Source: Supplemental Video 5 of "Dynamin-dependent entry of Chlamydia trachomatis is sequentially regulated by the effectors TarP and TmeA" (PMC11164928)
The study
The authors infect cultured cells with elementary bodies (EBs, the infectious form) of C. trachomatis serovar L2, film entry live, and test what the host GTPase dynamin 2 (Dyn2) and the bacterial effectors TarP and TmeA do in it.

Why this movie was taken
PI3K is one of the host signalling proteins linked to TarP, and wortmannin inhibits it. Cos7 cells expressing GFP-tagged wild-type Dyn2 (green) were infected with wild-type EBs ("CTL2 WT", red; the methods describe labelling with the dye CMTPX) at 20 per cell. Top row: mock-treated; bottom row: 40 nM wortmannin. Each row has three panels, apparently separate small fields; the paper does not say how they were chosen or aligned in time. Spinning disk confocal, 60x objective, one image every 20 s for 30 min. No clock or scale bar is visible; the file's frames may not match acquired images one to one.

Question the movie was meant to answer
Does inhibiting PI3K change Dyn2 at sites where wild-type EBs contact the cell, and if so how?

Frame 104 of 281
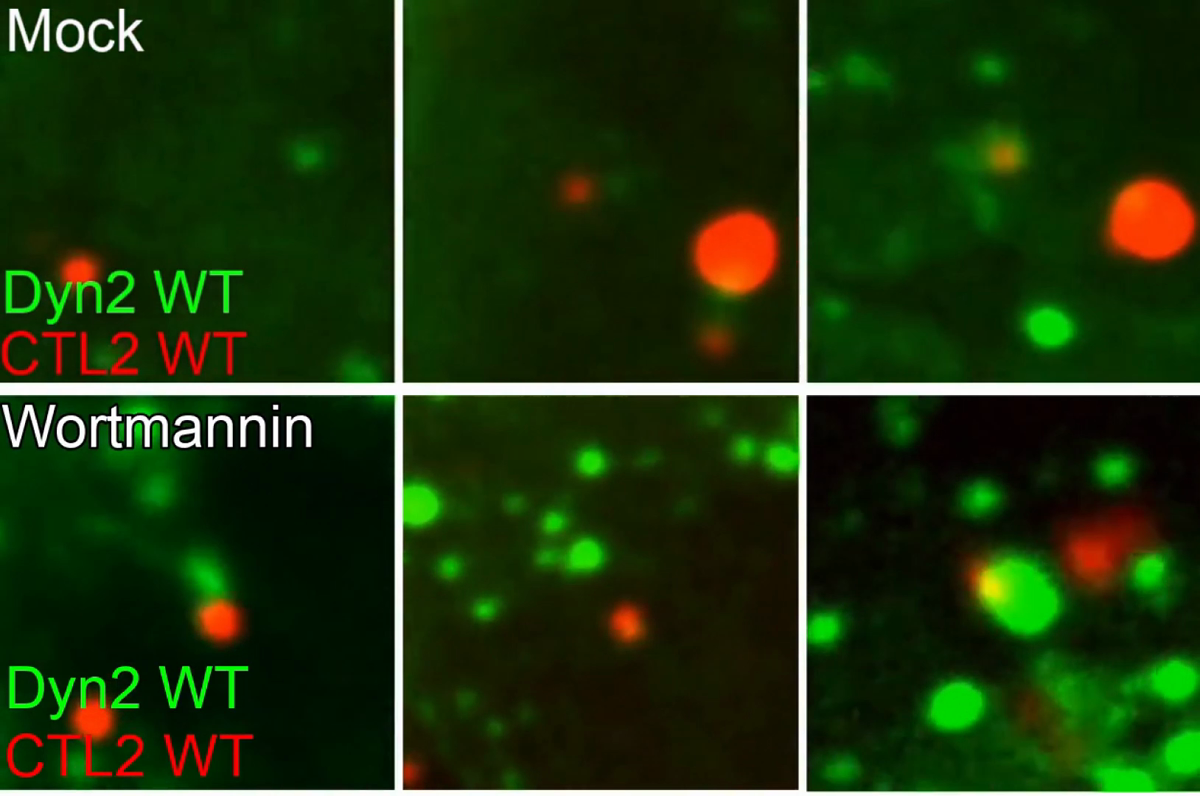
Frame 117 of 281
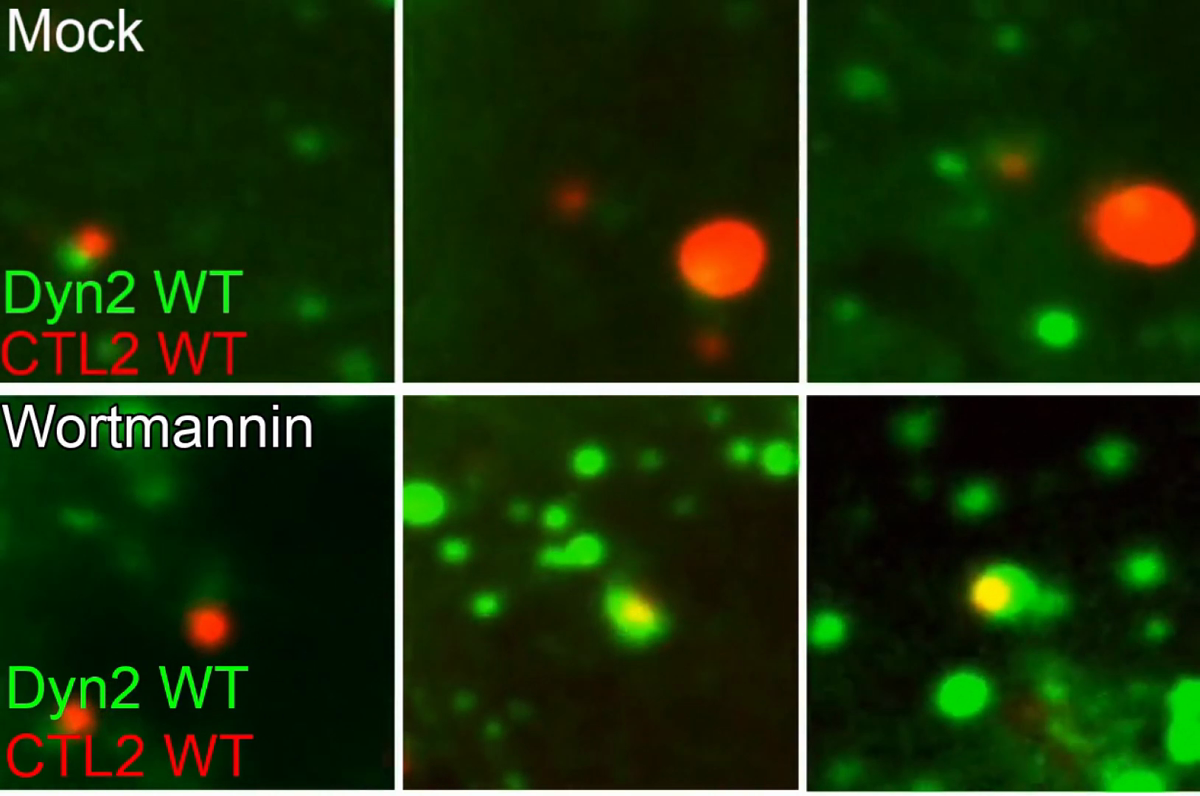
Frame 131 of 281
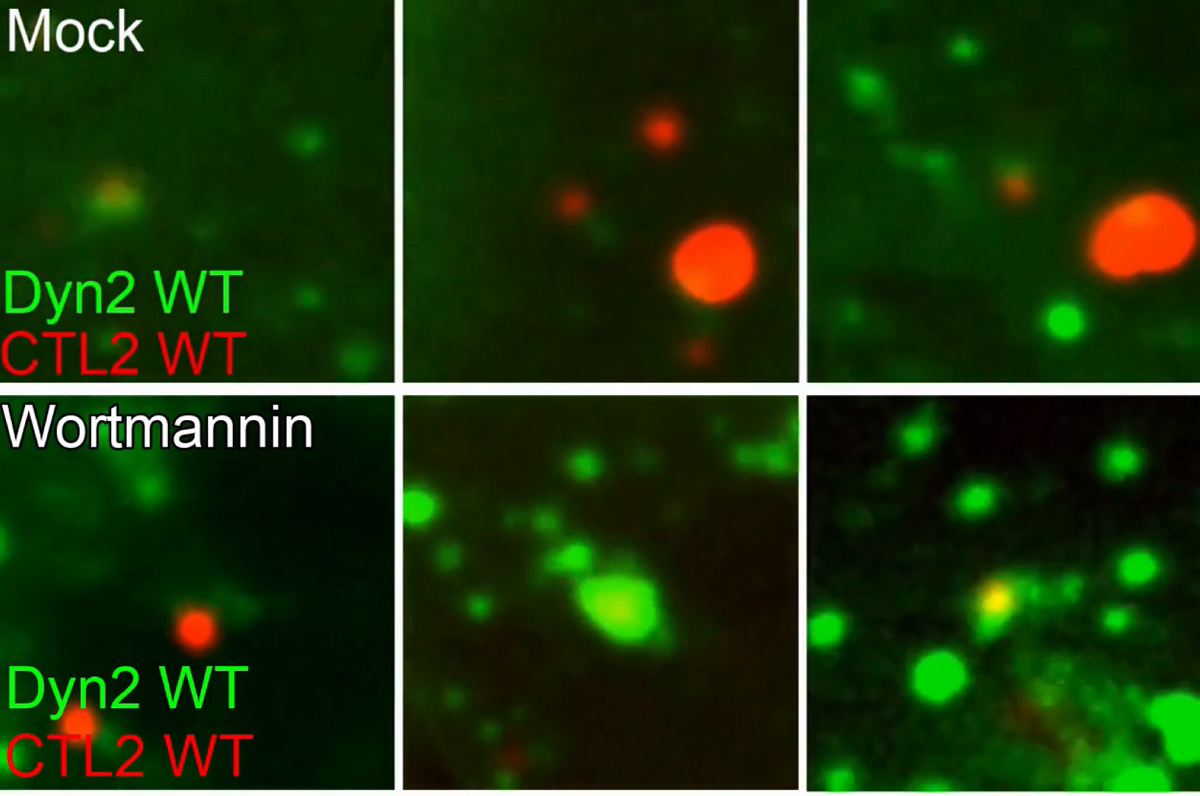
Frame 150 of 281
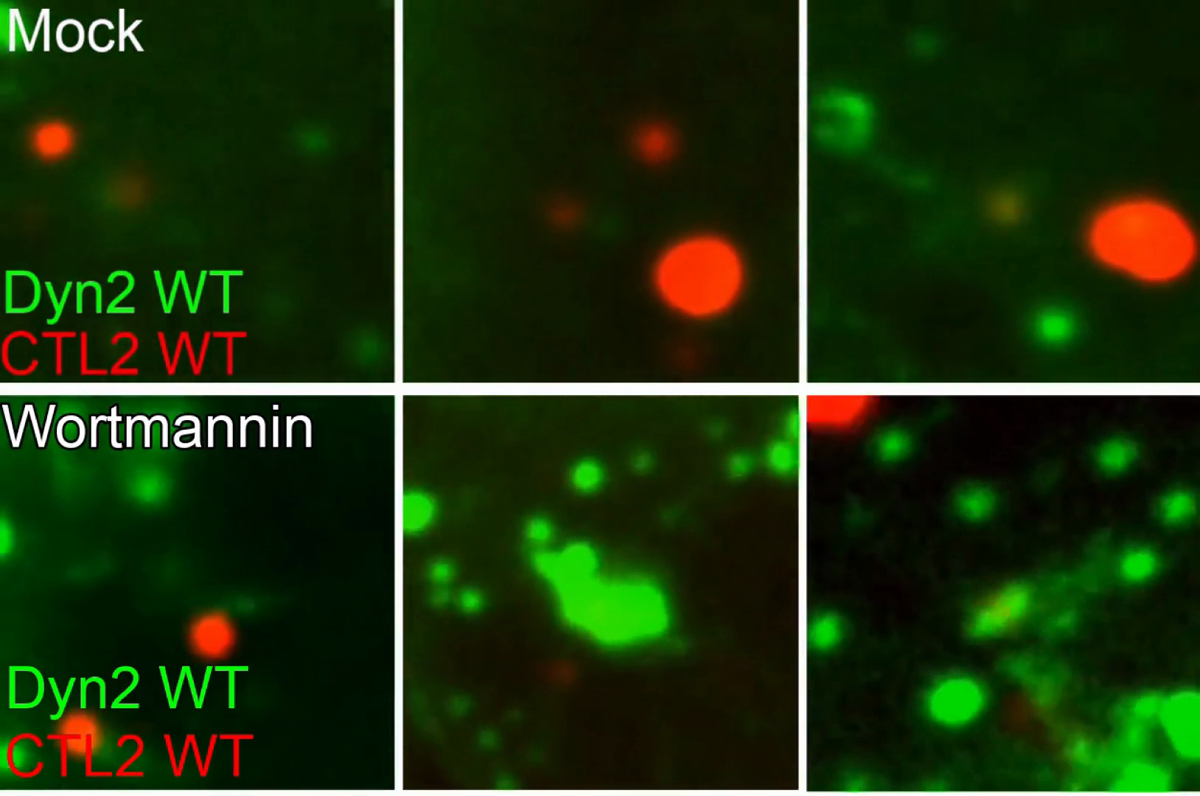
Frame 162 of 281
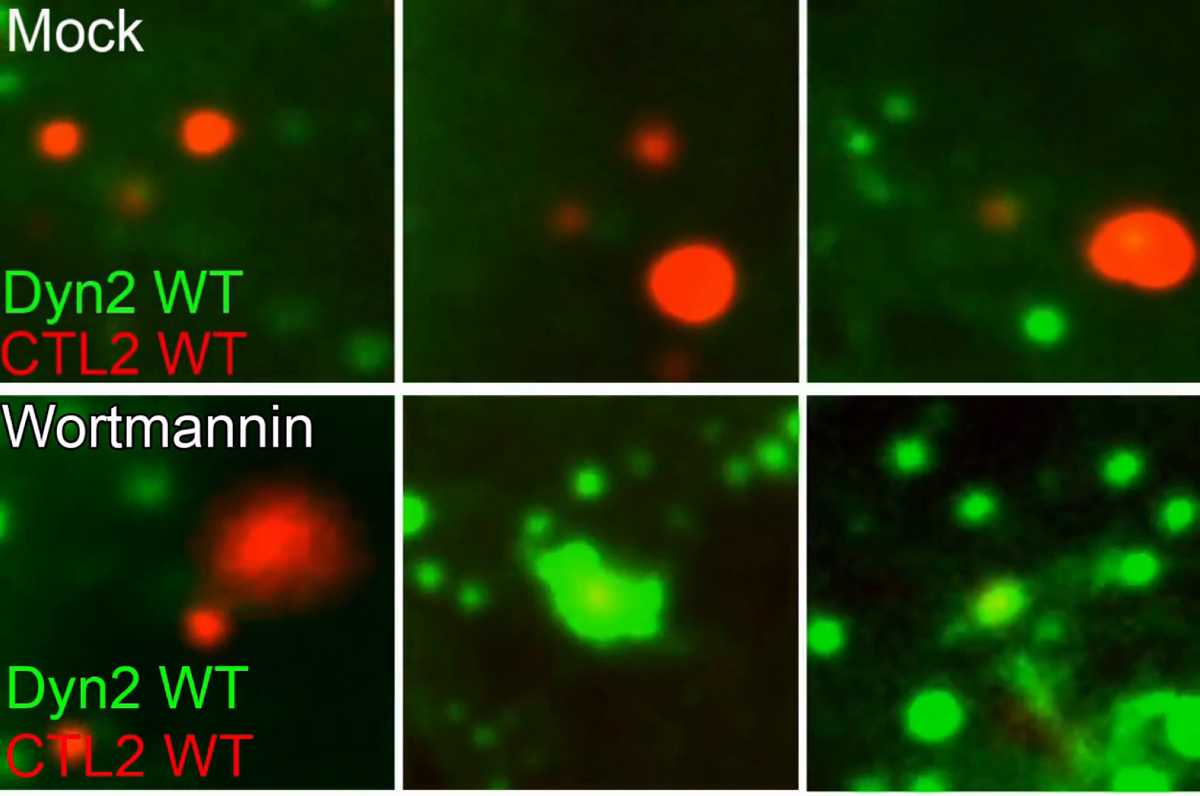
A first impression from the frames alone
EBs move away from their one-sided Dyn2 patch, and the two EBs with prolonged Dyn2 do not. Seen by eye: the first mock responder moves away from its lower Dyn2 patch (about frames 111-131) while a distant punctum stays put. The second responder in that field moves more than one EB width away from its Dyn2 tail (184-223), while its bare neighbour and the older dim EB keep their spacing. The middle mock EB moves away from its cap (190-206). The first wortmannin EB does the same (about 193-223) before clearing. With wortmannin, the third field's EB stays nearly fixed relative to neighbouring clusters, and the middle field's EB shifts toward existing Dyn2 clusters; both keep Dyn2. Known from other work: dynamin 2 occurs on actin comet tails. Inference: much of the Dyn2 may mark an actin-rich pushing zone behind the EB rather than a neck, with failed displacement linked to retention. The slow-clearing mock EB moved far but kept Dyn2, so movement alone does not ensure release.

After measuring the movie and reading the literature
Entering Chlamydia slide with dynamin trailing behind
In all five short-lived entry events measured, the Chlamydia particle slid sideways by one to two of its own widths with a patch of the host protein dynamin 2 travelling behind it, but the patch follows the motion better than it predicts it, so pushing is not shown.

The claim that one-sided dynamin 2 (Dyn2) pushes the entering Chlamydia particle (EB) did not pass its key test. If the patch pushed, its side at first appearance should predict the next step. It does so in 5 of 10 events, counting this movie and two others, while it fits the step just taken in 8 of 8. The patch trails.

What is seen is still striking. The file repeats each 20 s image about three times, so I removed repeats before tracking. In 5 of 5 short-lived responders, four mock and one wortmannin, Dyn2 sits 17-25 pixels to one side of an EB about 35 pixels wide, and the EB's net move of 43-71 pixels points away from it (cosines 0.87-1.00). The patch is not left behind: it travels about as far in the same direction, 5 of 5. In 3 of 5 the EB speeds up from 3-5 to 12-23 pixels per step, against about 3 for bystanders. Mock 3 jumps before its Dyn2 peak, and the wortmannin EB does not speed up.

Other movies agree in part. GFP-actin in Video 3 trails the EB in 4 of 4 measured events, with tails after Ryngo treatment. A mock EB in Video 4 does the same with Dyn2. With the Rac1 inhibitor in Video 4, 0 of 3 EBs burst, though 2 of 3 drift away from a weak patch. The paper's Fig. S1b shows Dyn2 and actin sharing one shape at an entry site. A co-moving, probably actin-rich zone carrying Dyn2 is therefore my best reading. What moves the EB is untested; a passive follower or a drawn-out neck remains possible.

The proposed link between failed displacement and lasting Dyn2 fails. One long-retaining EB loops about 150 pixels early on before settling; the other is buried in saturated green. A mock EB moved 71 pixels and kept Dyn2, and actin EBs that move farthest keep actin. Two EBs could not establish the link anyway.

The source paper shows sideways traces in kymographs (Figs 1d, 4e, S1a), used only for timing in the passages I read, and plots the wortmannin retention (Figs 4b, S5d). Dynamin 2 on actin tails behind moving Listeria is known. Left as new is the measured, trailing, co-moving patch during Chlamydia entry, for these few selected wild-type events. Imaging Dyn2, actin and EB together every 1-2 s, with Arp2/3 inhibition, would decide whether anything pushes.

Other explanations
1. Passive follower (about 25% as the whole account): the EB is moved by the cell surface or a protrusion, and Dyn2 follows. For: the onset and start/end tests; mock 3 jumps before its Dyn2 peak. Against: bystanders stay slow, and in 3 of 5 the burst coincides with Dyn2. Cannot be settled at 20 s.
2. Neck or tubule drawn out behind an inward-moving EB (about 15%). For: label dims as the EB goes; Dyn2 is a scission protein; motion in depth was not measured. Against: the patch is as wide as an EB and actin has a similar shape. May coexist with the main reading.
3. Drift, channel delay or registration (about 5%). Against: bystanders at 2.6-3.3 px per step; bare EBs show no offset; offset points different ways within one panel. For: no shared reference for mock 1 first EB or the wortmannin fields.
4. Failed displacement causes Dyn2 retention (under 10%): two EBs, one of which does travel; mock 1 second EB moved 71 px and kept Dyn2; the Ryngo actin EBs move farthest (142, 119 px) and keep actin long. The paper attributes retention to PI3K/Rac1 inhibition.

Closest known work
Nearest for the kind: PMC3236215 (opened): endogenous dynamin 2 is in Listeria actin comet tails; its depletion shortens tails and slows bacteria (16.7 to about 10 um/min); it cites Orth 2002 and Lee and De Camilli 2002 for dynamin at actin tails. Same: Dyn2 behind a moving bacterium. Different: motility in the cytosol, not entry. Nearest for the event: PMC11164928 (source, opened): Dyn2 and actin co-recruited, sideways kymographs, no analysis of direction. PMC12203932 (opened by passage): review placing Dyn2 as a neck collar; no motion in those passages. PMC5955597 (opened by passage): macropinocytosis-like entry, motile early vacuoles with a PI3P reporter, wortmannin-insensitive uptake in HeLa. PMC10571596: preprint, not opened. Left as new: the measured one-sided, co-moving Dyn2 patch during EB entry, and that it trails rather than leads.

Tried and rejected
First script ran out of memory; a loose tracker jumped and was replaced. Rejected: the patch stays put while the EB leaves (it follows, 5 of 5). Rejected: offset at onset predicts the next step (5 of 10, chance level). Rejected: long-retaining EBs never travel (wortmannin 3 loops). Averaged over the window, the offset agrees with the next step in all ten events (mean cosine 0.31-0.88) but better with the previous one, so this was dropped as evidence of pushing. Not run, because the material is not here: Dyn2, actin and EB together at fast intervals; Arp2/3 inhibition; depth tracking; TarP/TmeA mutants quantified.

